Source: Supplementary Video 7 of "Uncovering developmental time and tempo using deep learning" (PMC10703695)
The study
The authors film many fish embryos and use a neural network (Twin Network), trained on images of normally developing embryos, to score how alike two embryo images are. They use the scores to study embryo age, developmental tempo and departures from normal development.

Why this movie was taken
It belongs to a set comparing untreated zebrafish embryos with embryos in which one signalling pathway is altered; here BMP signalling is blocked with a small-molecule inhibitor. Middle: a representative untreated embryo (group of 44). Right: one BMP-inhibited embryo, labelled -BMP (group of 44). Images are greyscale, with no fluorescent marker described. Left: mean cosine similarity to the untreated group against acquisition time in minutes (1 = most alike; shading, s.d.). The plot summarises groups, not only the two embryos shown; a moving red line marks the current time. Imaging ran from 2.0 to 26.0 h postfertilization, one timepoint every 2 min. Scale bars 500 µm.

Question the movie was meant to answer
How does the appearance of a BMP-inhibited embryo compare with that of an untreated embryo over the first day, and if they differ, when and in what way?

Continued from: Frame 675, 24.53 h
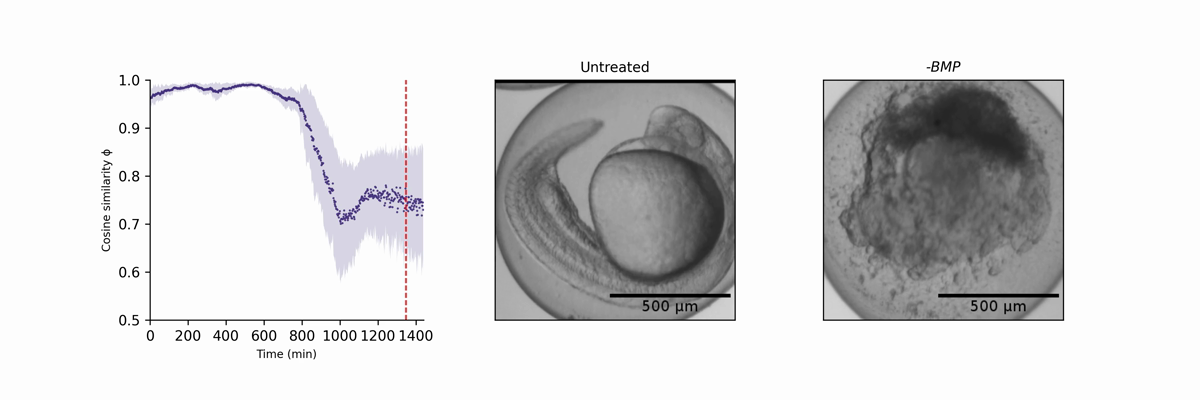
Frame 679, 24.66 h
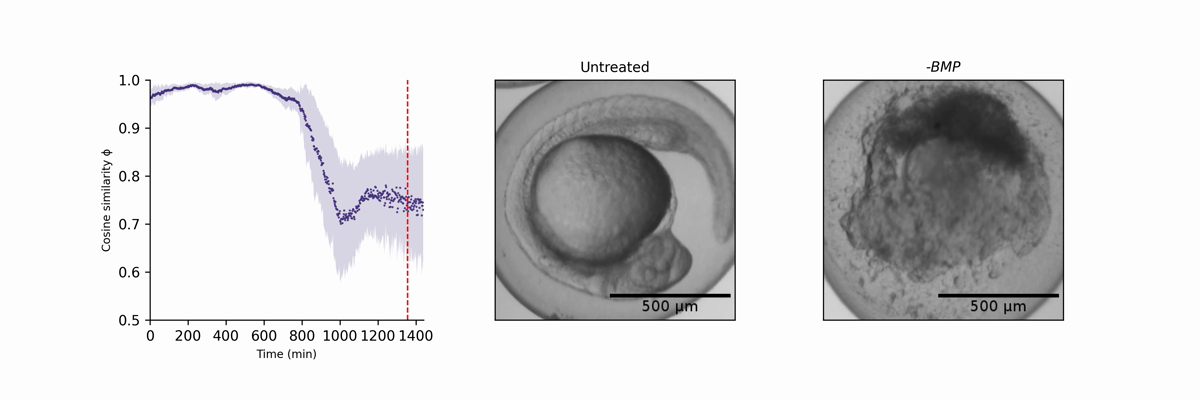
The untreated embryo turns in a quick burst and then nearly stops, as intermittent muscle activity would do. Between 24.53 and 24.56 h its body wheels by roughly a quarter turn or slightly more. The head-to-tail order keeps the same sense, so it again shows the same flank. By 24.66 h, the head and tail tip have shifted only slightly. In zebrafish, spontaneous coiling peaks near 19 h and becomes less frequent by about 26 h, but coils would still be expected within these six quieter minutes. Probably most coils are followed by recoil, and only some push against the chorion hard enough to turn the body, though no coil is caught here.

The thin-walled clear space stays between head and yolk throughout the turn, so it belongs to the embryo, which supports the pericardial reading. Somites and the yolk extension are clear.

The burst embryo does not visibly change, and group similarity stays near 0.75.

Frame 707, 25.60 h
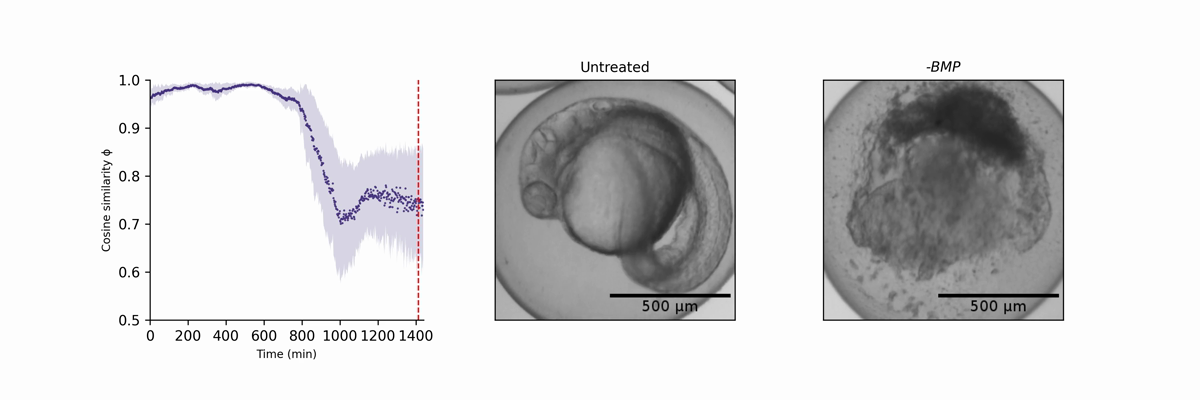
The untreated embryo's muscles stay active, so the quiet spell at 24.66 h was brief: its head is nearly opposite by 24.83 h, back by 24.96 h, and keeps moving in later views. Head-to-tail order keeps one sense, so the body still mostly wheels with the same flank toward us. The tail is doubled back at 24.96 and 25.43 h, and crosses the yolk toward the head at 25.13 and 25.60 h. Such crossings fit sideways coiling, but a lengthening tail confined by the chorion may also rest folded there, so not every overlap need be a contraction.

Behind the eye, a small oval containing one or two dots stays with the hindbrain as the embryo turns, probably the otic vesicle with its otoliths, strengthening the 22 h identification. The eye still shows no obvious dark pigment, which in zebrafish first appears around this age.

The burst embryo's remains barely change, and group similarity stays near 0.74–0.75, with no sign of average recovery.

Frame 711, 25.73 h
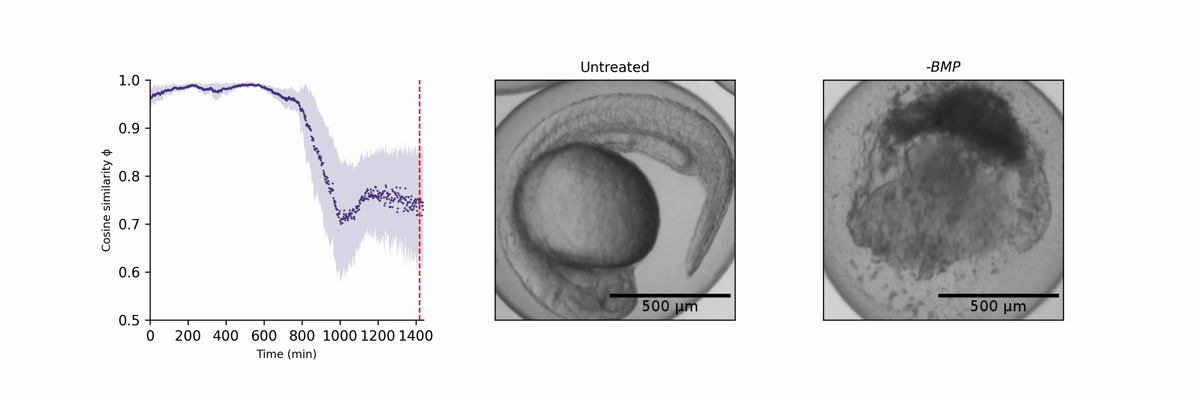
The untreated embryo's muscles wheel it by roughly a third of a turn while its tail uncoils. At 25.60 h the tail crosses the yolk; minutes later it bends sharply behind the trunk with a blurred tip near the head, and by 25.73 h it lies open and sharp along its length. The blurred tip was out of the focal plane, as sideways bending should make it in an embryo lying on its flank. Since the tail can lie open inside the same chorion, this crossing was probably a muscle contraction and relaxation, which weakens the resting-fold alternative I left open at 25.60 h, though two-minute sampling misses the stroke itself.

The opened view shows the tail continuing well beyond the blunt end of the yolk extension. That free tail is much of what BMP-dependent ventral and posterior patterning normally helps build.

The burst embryo's remains do not visibly change, and group similarity stays near 0.74.

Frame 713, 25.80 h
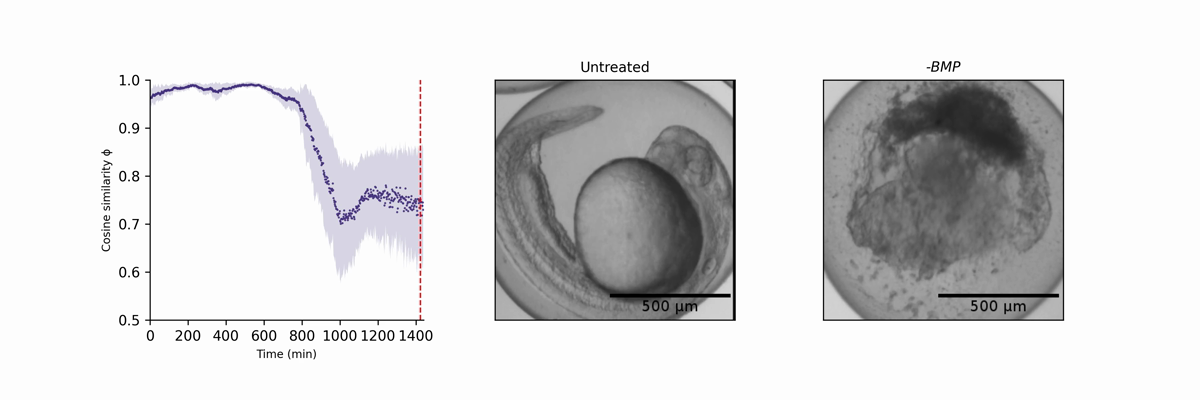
The untreated embryo's trunk and tail muscles turn it again, fast and then still: within one two-minute interval it wheels by roughly a third of a turn, and over the next two minutes it barely moves. Head and tail shift together and the head-to-tail order keeps its sense, so the body again wheels as a unit with the same flank toward us. The tail comes to rest bent forward, its tip approaching the head across clear fluid. This repeats the burst and pause of 24.66 h, as expected if occasional strong coils push against the chorion, although the stroke itself falls between frames.

The turn brings the head into clear view. The eye cup surrounds a round lens, and a small oval with a dark dot lies well behind it, supporting the otic vesicle and otolith reading. The gap is about four vesicle lengths; in zebrafish this gap shrinks as the head straightens, and its size here roughly fits just over one day.

The burst embryo's remains do not visibly change, and group similarity stays near 0.74.

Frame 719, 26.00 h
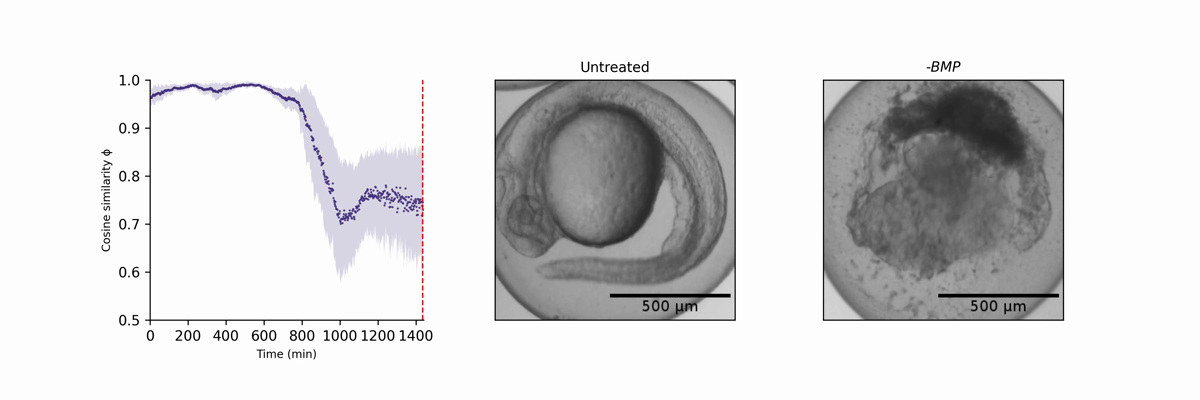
The untreated embryo's muscles swing it roughly half a turn by 25.87 h and about halfway round again by 25.90 h; by 26.00 h it is back near its 25.87 h position. The second swing adds a roll: at 25.90 h the yolk faces us and hides part of the trunk, so the body does not always wheel flat with one flank toward us. By 26.00 h the flank view returns, with lens, probable otic vesicle and yolk extension in their earlier order, so pose changed while anatomy did not.

At 25.90 h a thin, translucent rim edges the tail, probably the median fin fold. In weakly dorsalized mutants the ventral part of this fold is lost first, so it is a sensitive sign of normal BMP patterning.

The burst embryo's remains do not change. Group similarity ends near 0.74: the groups matched through gastrulation, drifted apart from about 12 h, and diverged steeply after 15 h, well after BMP patterning normally begins.

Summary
BMP signalling patterns the zebrafish dorsoventral axis: high activity specifies ventral and much posterior tissue and guides cell convergence during gastrulation. Both embryos cleave at 2 h, begin epiboly by about 4–5 h, form a thickened margin at 6–7 h and finish epiboly around 10.5 h, so these steps appear not to need normal BMP signalling. From 10.5 h the inhibited embryo stretches into a long ellipsoid, reaching at least 1.8 times its width by about 12.7 h, probably because expanded dorsal and somitic tissue belts the yolk. Its tailbud grows into a stubby curl from about 14 h, its yolk rounds by 16 h, and tissue darkens from about 17 h. Between 18.04 and 18.18 h the yolk bursts, and the remains then settle. The untreated embryo shows somites from about 12.5 h, then forms a free tail, yolk extension and eye, and a probable otic vesicle. It turns repeatedly from about 19.5 h, probably driven by trunk muscle contractions; one swing is fast enough to blur the whole body at 22.12 h.

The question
The embryos look alike through gastrulation. The inhibited one then departs by abnormal elongation (10.5–13 h), a curled tail (14–15 h), and tissue breakdown and rupture (18.18 h). The untreated embryo builds a normal axis. Group similarity is about 0.97–0.99 until 12 h, drifts down, falls steeply after 15 h to about 0.71 near 19 h, and ends near 0.74. The movie clearly answers when and how these two embryos differ; 12.16, 18.25 and 26.00 h show it best. It answers only partly for the group: one embryo cannot show how common bursting is, and neither BMP activity nor tissue identity is labelled.

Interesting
1. The inhibited embryo is visibly elongated by 11–12 h while group similarity is still about 0.98–0.99. Inhibited embryos may vary, or the score may be insensitive to this shape. The study's swirl-mutant and severest-class (C5) movies show the same mismatch: their example embryos are about 1.4 and 1.6 times as long as wide at 12 h, with group scores still near 0.98. This favours an insensitive score, but three embryos do not prove it. Comparing each embryo's score with its measured aspect ratio would distinguish these.

2. The yolk rounds and tissue darkens before the burst. Somitic constriction may tear the yolk membrane, as described for bmp7a mutants (PMC8964609), or dying tissue may give way first; I cannot choose confidently. The swirl and C5 examples also elongate and then round, yet remain in one piece at 26 h, so rounding alone does not make bursting inevitable. Live death dyes with a membrane reporter would show the order, and laser-cutting the somitic belt should delay rupture if constriction causes it.

3. Similarity rises slightly after about 19 h although this embryo is dead, and its points scatter more while the untreated embryo keeps turning. Clearing debris, intact survivors or changing poses could contribute; I am moderately confident that movement adds scatter. Rescoring without burst embryos, and repeating with untreated embryos immobilized, would separate these.

